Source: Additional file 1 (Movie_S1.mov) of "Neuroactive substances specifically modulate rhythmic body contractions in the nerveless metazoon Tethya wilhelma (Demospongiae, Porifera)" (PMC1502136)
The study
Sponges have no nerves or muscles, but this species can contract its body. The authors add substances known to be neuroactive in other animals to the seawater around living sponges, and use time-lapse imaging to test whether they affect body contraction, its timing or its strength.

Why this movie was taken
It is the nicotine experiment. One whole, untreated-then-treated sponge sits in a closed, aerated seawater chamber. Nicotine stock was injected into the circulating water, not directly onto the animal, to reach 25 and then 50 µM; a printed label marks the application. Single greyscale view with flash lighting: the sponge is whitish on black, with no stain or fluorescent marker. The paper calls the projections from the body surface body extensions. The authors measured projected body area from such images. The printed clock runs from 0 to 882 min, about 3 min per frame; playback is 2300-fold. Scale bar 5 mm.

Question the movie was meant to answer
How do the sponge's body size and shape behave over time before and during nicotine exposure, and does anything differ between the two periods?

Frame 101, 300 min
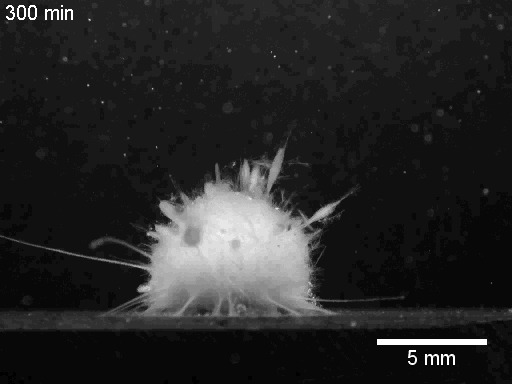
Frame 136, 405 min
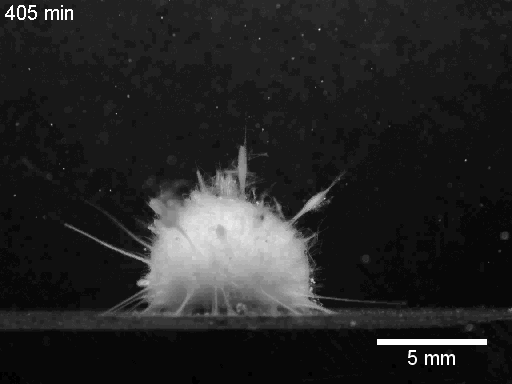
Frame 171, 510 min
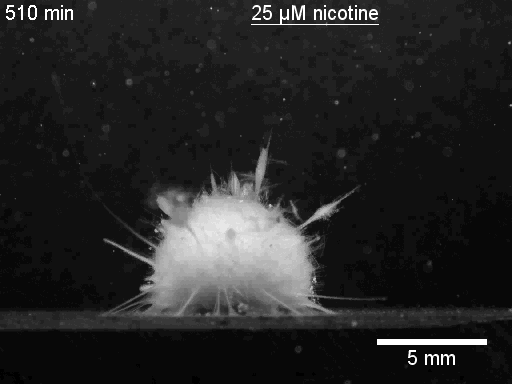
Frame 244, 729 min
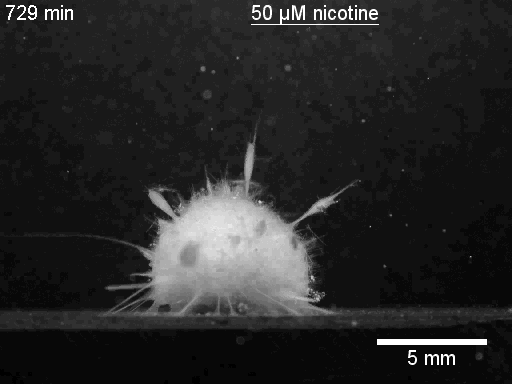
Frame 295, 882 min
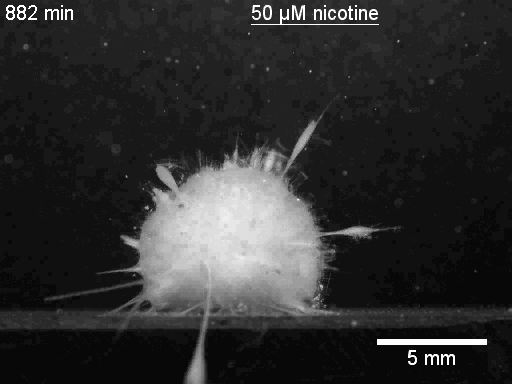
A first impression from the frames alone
Last contraction is shallower, held longer and more synchronous than the seven before it. Seen: the body loses about a third of its projected area, against about 40% before. It stays near its low for about 20 min instead of 6 to 9, and apex and both flanks shrink nearly together. The low comes about 120 min after the previous one, the longest interval in the record. Several features of the cycle change together while the body still contracts and relaxes. Inference: fewer pinacocytes recruited, less force, or slower relaxation. The event comes hours after dosing, so a cumulative or slow-uptake nicotine effect is possible; so are fatigue, chamber ageing and mechanical change from the drooping extension. It is one event in one animal.

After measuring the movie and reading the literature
Sponge's last contraction: shallower and held longer
In one nicotine-treated sponge, one squeeze out of eight (the last) shrank the body by about 30% instead of 38-40% and stayed near its low for about 20 minutes instead of 9 to 15; the cause is untested, and the published graph stops partway through this squeeze.

What cannot be tested comes first. There is no age-matched vehicle or untreated recording, washout, second nicotine animal or second view, so neither the cause nor the cell mechanism of this event is established.

What is seen is one contraction of eight in one animal. Tethya wilhelma has no muscle but squeezes its whole body about every hour and a half. Seven squeezes each remove 38-40% of projected area. The eighth, about three hours after nicotine was raised to 50 uM, removes 30%; it is the smallest at five of five segmentation settings. It stays near its low for seven frames (21 minutes) against three to five. The fall is normal in speed and the rise is slow. The interval is the longest, but by as little as 4.5 minutes.

One result weakens the depth claim. Height loss lies inside the range of the other seven, and widths are at the low end by about a point or inside the range. Only area is clearly separated. Part of the shallow, flat trough may therefore be different zones reaching their minima at different times: the base is still shrinking while the apex re-expands. A lean of the body is not excluded, although the camera moved by at most half a pixel.

The synchrony claim is half right. In seven of seven earlier contractions the base leads the apex by two measures, and in the eighth the apex is slightly first. A coarser measure puts it close to contractions 5 and 6, and five of nine pre-dose contractions in other sponges are also apex-first or near-synchronous. The order is not a drug signature.

Size was falling before nicotine, and three of four contractions under nicotine are normal in depth, one of them at 50 uM. Nicotinic receptors have not been identified in sponge genomes. Against plain drift, the change is abrupt, and none of twelve pre-dose contractions in five other movies is long-held, although those are early in their recordings. I put ordinary variability or drift at 55% and delayed nicotine action at 25%.

The paper states that contractions were equally strong and nicotine without effect. Fig. 2b ends at 14.0 h, partway down this contraction, so its trough and recovery are only in the movie, though Table 1 probably counts its timing (inference). Shallow, wide contractions are already plotted for nitric oxide. What remains new is a single such contraction under nicotine. Longer exposure with matched vehicle controls would decide it.

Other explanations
1) Delayed or cumulative nicotine effect, about 25%. For: about 3 h after 50 uM and 6.6 h after 25 uM; attenuation is a known outcome with caffeine, glycine and NO. Against: 1 of 4 contractions, no washout, no control at matched age; contraction 7, about an hour after the 50 uM step, is normal.
2) Viewing-angle or outline artefact, about 10%. For: height and some widths are near or inside the normal range; one view cannot exclude body lean. Against: camera shift at most 0.55 px; same sign at 5 of 5 settings; the long low is also seen in height and lower width (7 frames each against 3-6 and 3-5).
3) Mechanical load or shape change from the drooping extension, about 10%. For: longer in this period. Against: already drooping before normal contraction 7 (frames 237-239).
4) Cell mechanism (fewer pinacocytes recruited, less force, slower relaxation): untestable here. Slower relaxation fits the slow rise but alone would not make a shallower trough.

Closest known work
Nearest paper opened: PMC1502136 (the source). Same: attenuated amplitude under caffeine, glycine and NO, a prolonged contracted state under caffeine, near-simultaneous shrinkage in the second phase of the glycine response, wide shallow contractions under NO (Fig. 6b). Left as new: one such contraction under nicotine, which the paper calls without effect, with the trough outside its plotted range.
PMC11883242 (passages opened): ATP and glutamate coordinate contractions in Ephydatia, NO involvement; no nicotine result in the passages read.
PMC6825365 (passages opened): nAChRs not identified in poriferan genomes.
PMC9287330 (search opening only): contractile module of Ephydatia.
Nickel 2004 J Exp Biol, likeliest place for spontaneous shallow contractions, was not found in the open collection and not read.

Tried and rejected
Threshold, opening radius, drooping extension, repeated frames and camera shift as causes: tested and rejected. Body lean: tested with width and height, not excluded, probability raised. "More synchronous" as a global statement: rejected, since the downstroke is more synchronous but the tail is not. Outright wave reversal: not claimed; 8 is the extreme in every lag measure but close to contractions 5 and 6 in one, and apex-first order is seen in untreated sponges. "Longest interval": kept only as marginal. Width of the lowest 15 rows discarded, too noisy from basal extensions. Checks gave no output; replaced by 19-21.

